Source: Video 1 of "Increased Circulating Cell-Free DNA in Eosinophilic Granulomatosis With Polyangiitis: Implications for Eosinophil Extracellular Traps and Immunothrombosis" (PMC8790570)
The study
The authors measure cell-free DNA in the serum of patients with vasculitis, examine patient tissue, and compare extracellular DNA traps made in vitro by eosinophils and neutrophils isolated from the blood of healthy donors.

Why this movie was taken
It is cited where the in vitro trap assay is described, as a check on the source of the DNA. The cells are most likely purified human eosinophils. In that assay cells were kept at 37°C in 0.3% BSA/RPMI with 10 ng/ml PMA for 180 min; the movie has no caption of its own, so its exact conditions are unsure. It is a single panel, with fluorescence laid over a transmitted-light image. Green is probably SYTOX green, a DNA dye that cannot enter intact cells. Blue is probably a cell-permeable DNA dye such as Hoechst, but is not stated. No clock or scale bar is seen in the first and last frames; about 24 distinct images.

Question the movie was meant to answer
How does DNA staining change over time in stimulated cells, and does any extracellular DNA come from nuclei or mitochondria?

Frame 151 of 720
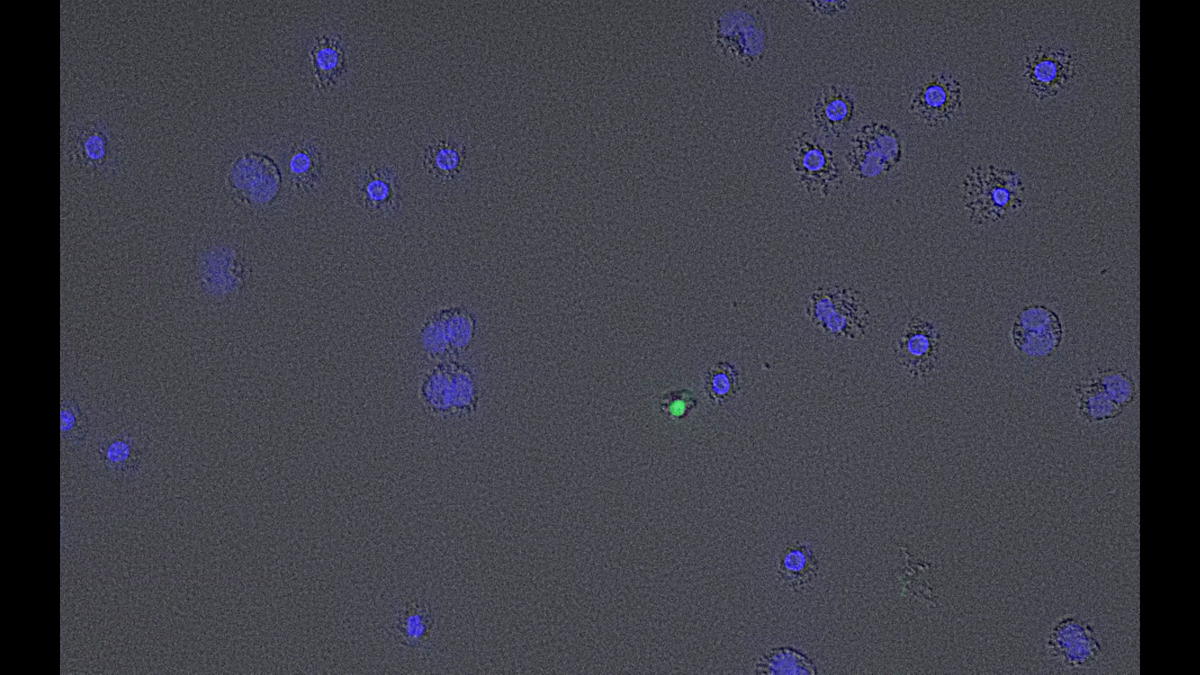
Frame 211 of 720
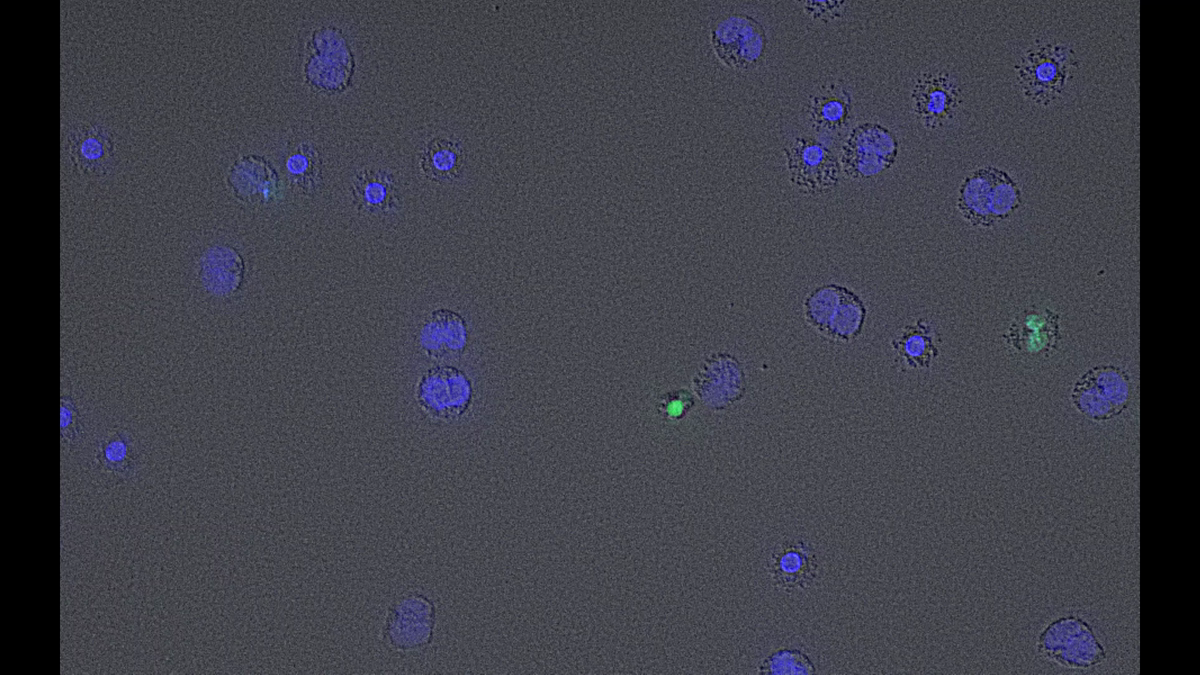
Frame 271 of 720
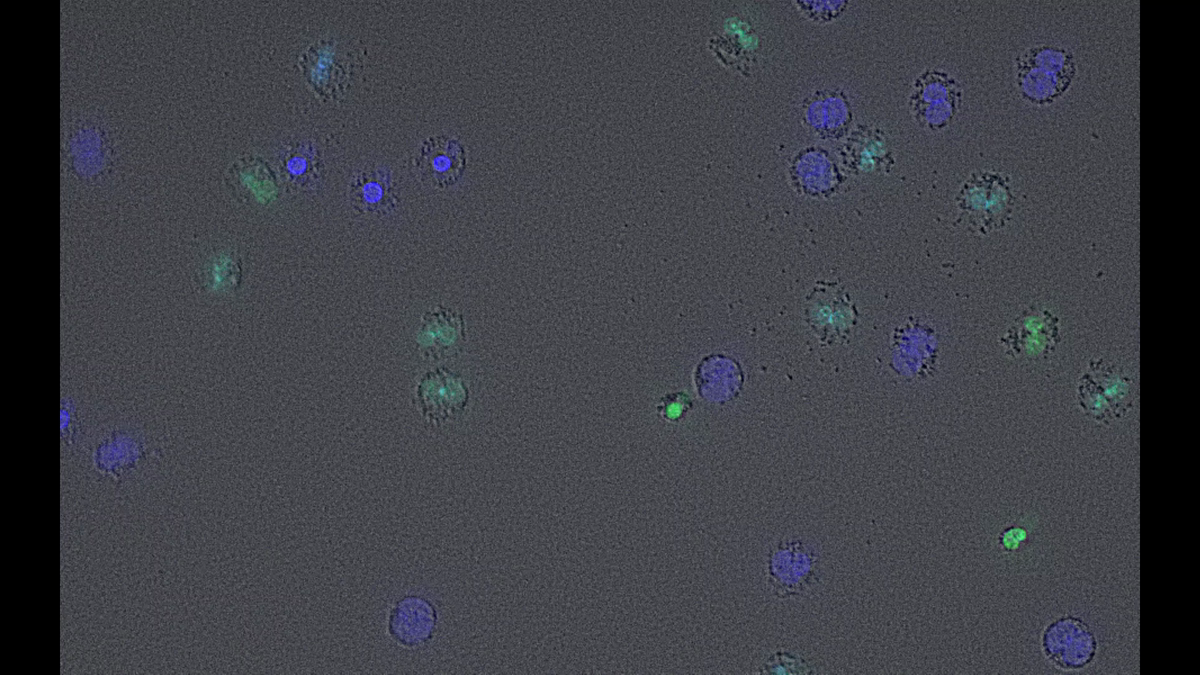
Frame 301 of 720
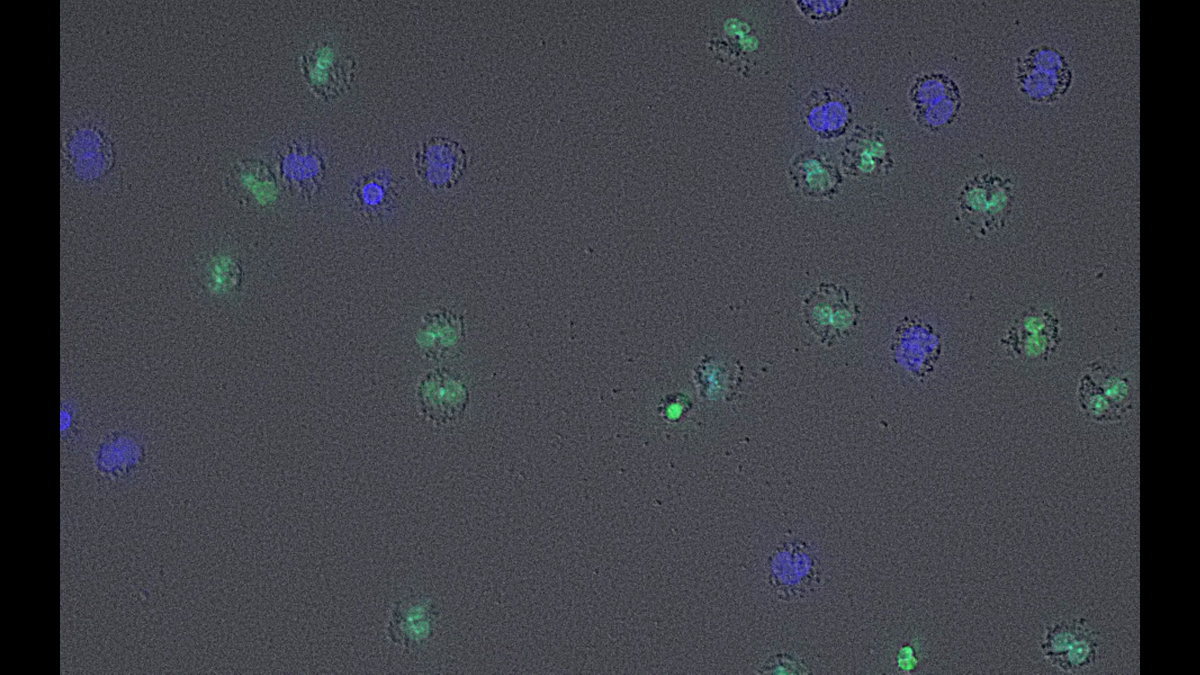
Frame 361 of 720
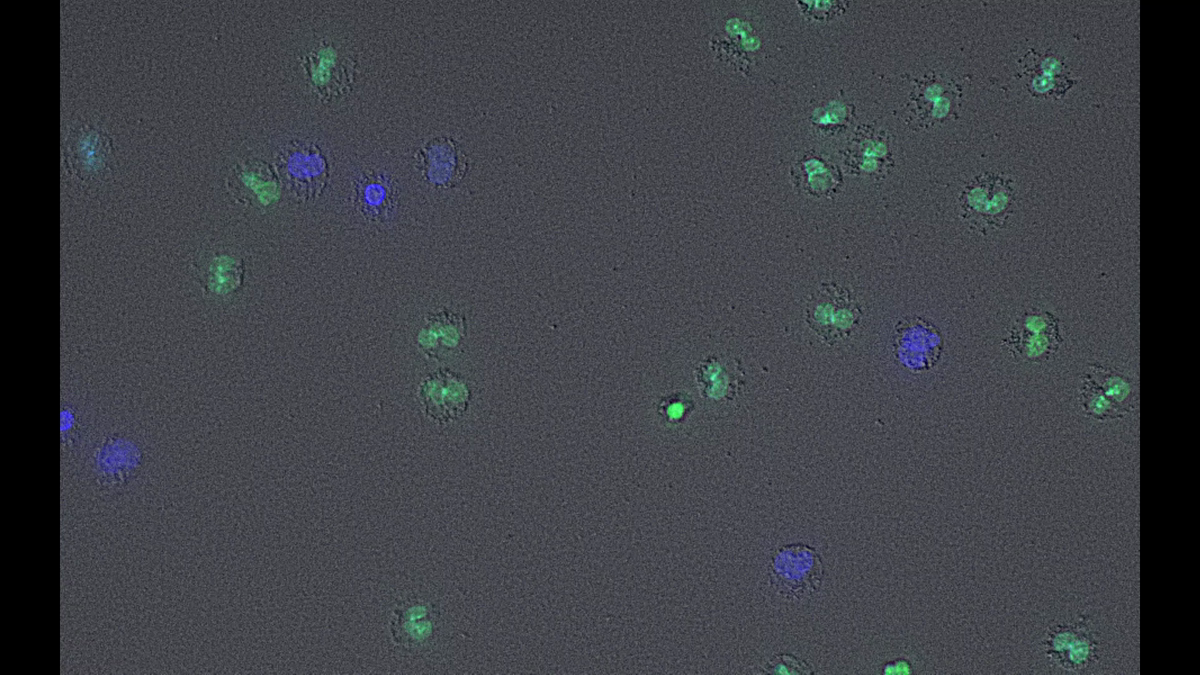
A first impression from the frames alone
Lysis occurs as a burst: cells that swelled at very different times rupture in the same image step. Seen: about ten swollen eosinophils become SYTOX-positive between the images at 241 and 271. Some were already swollen at 91 (upper cell of the stacked pair), some by 151 (its lower partner), and others only by 181-211. Several compact nuclei swell in the same step. Neighbours and distant cells lyse together, so rupture time does not follow swelling time by a fixed delay. Inference: a shared trigger (released oxidants or granule proteins, a change in medium, illumination) or a common clock started by the stimulus may set lysis separately from chromatin swelling. The main alternative is a longer real time gap between these two images. The drifting dead cell gives a crude internal ruler: it moves no farther in 241-271 than in 271-301, which argues weakly against a large gap if flow was steady.

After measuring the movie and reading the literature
Many swollen eosinophils burst within one image step
In one movie, 10 of 28 tracked eosinophils let a dead-cell DNA dye in within a single image step, mostly because many had swollen together and each bursts about 3-4 images after swelling, with some extra bunching whose cause cannot be told.

Three things could not be tested: real intervals between images (no timestamps), a shared trigger (nothing was perturbed), and repetition (one movie, one field).

Eosinophils given PMA round up their nuclei, swell them until chromatin fills the cell, then rupture, letting SYTOX in. The first reader saw about ten rupture in one image step and proposed that rupture is timed separately from swelling.

The burst is there. Ten of 28 tracked cells first turn SYTOX-positive at 271, none at 241 and four at 301. Among clean cells, 9 of 16 that were swollen and intact ruptured in that step, after 0 of 12 in the step before. Nuclear collapse and loss of the smooth outline accompany the dye, so it is lysis, not display scaling.

The inference is mostly not right. Rupture follows swelling (rho 0.9; 0.73-0.93 across thresholds), and 17 of 23 delays are 3 or 4 images. Eight of nine burst cells swelled in two adjacent images; one had been swollen since 91. A cohort that swells together should rupture together. This order, with swelling as the point of no return, is published for neutrophils and described as stages in eosinophils.

Something is left over. With delays shuffled the largest bin averages about five; nine has P about 0.004, or 0.004-0.024 depending on the swelling threshold. The bin was picked after it was seen, so this is suggestive only.

Chance, a longer interval or a shared cue could supply the excess. An interval 2-2.5 times longer fits better than equal spacing. Against a large gap, all ten burst cells are only partly filled and bluer than two cells that had lysed earlier. That does not rule out a gap of 1.5-2 times. A drifting dead cell moved less than in the next step, a weak ruler because it later stops. A shared cue remains possible, but seven swollen cells survived it and there is no spatial clustering. Dye arrival is excluded because cells stained earlier.

The source paper cites the video only for the absence of mitochondrial DNA traps. Figure 5 shows end-point SYTOX, DNase resistance and SEM; Figure 4 is tissue; the supplement has no video legend. Published propagation of NETosis is local, unlike this pattern.

Verdict: observation confirmed; separate control of rupture not established. What is new is small: lags for 23 eosinophils and a modest unexplained excess. Acquisition timestamps would decide most of what remains.

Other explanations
1. A longer real interval between 241 and 271 (about 25%). FOR: no timestamps; an interval 2-2.5 times longer fits best (log-likelihood -27.8 to -28.0 against -32.7). AGAINST: all ten burst cells are incompletely filled (0.48-0.94, normalised to a resident dead cell) and bluer (blue/green 0.54-1.83) than the two cells lysed earlier in the same image (0.47 and 0.16), whereas later cells often fill to 0.8-1.0 within one step. This does not exclude a moderate gap: with rising hazard and filling lasting 1 to 1.5 steps, a twofold gap gives such a picture with probability 0.08-0.56, a threefold gap 0.005-0.08. The drifting dead cell moved about 113 px in 241-271 and about 161 px in 271-301 (positions); a weak ruler, as it has stopped by 331.
2. A shared trigger for rupture such as oxidants, granule products, light or medium (about 15%). FOR: the excess; one cell swollen since 91 lyses with the rest. AGAINST: lysis tracks swelling; 7 of 16 swollen cells did not lyse; no spatial clustering (mean pair distance 435 px against 473 expected, P=0.23; Mantel P=0.33), which weighs only against a local cue. Untested directly.
3. Display or focus artefact (under 3%). The resident dead cell dims about 13% at 271, which would hide green, and cell shape changes too.
4. Arrival of dye (under 2%). A SYTOX-positive dead cell is present from image 31 and cells lyse at 181 and 211.

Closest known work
Nearest: PMC6138659 (opened at passages). Neutrophils, PMA, single-cell live imaging, 139 cells. Same: chromatin swells to the cell edge, then the cell ruptures; onset of swelling averages 56 min, rupture 116 min, and swelling is the point of no return. Differs: neutrophils; onset times broadly distributed; no synchronous burst in the passages read.
PMC11882434 (opened at passages): human eosinophils; nuclear rounding, chromatin spreading and membrane rupture as stages; PMA release detectable at 2 h. Differs: population curves, and the authors say they could not clearly follow one eosinophil through the stages.
PMC10980821 (opened at passages): NETotic neutrophils induce NETosis in nearby cells, density-dependent, spatially restricted. Differs: local spread; the present burst is not spatially clustered.
Left as new: per-cell swelling-to-rupture lags in 23 eosinophils of one field, and an unexplained modest excess of same-step rupture.
PMC7930393 and PMC5423591 appeared in searches only and were not opened.

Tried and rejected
Spatial clustering: null. Longer delay for early swellers: delay against swelling time rho -0.36, P=0.10; right direction for synchronisation, not significant. Order of filling within the burst: P=0.10 or 0.22. Fill state as proof against a gap: it argues against a large gap only. Debris as a flow ruler: automatic tracking jumped between objects. Raw SYTOX fill: replaced by dead-cell-normalised fill because image 271 is dimmer in green. Swelling onsets of five cells were corrected by hand; the excess also appears with automatic onsets at seven thresholds, though weaker at lax ones. Three early-swelling cells had their onset set by eye at 91. Searches for a published synchronous burst found none, but they were not exhaustive.

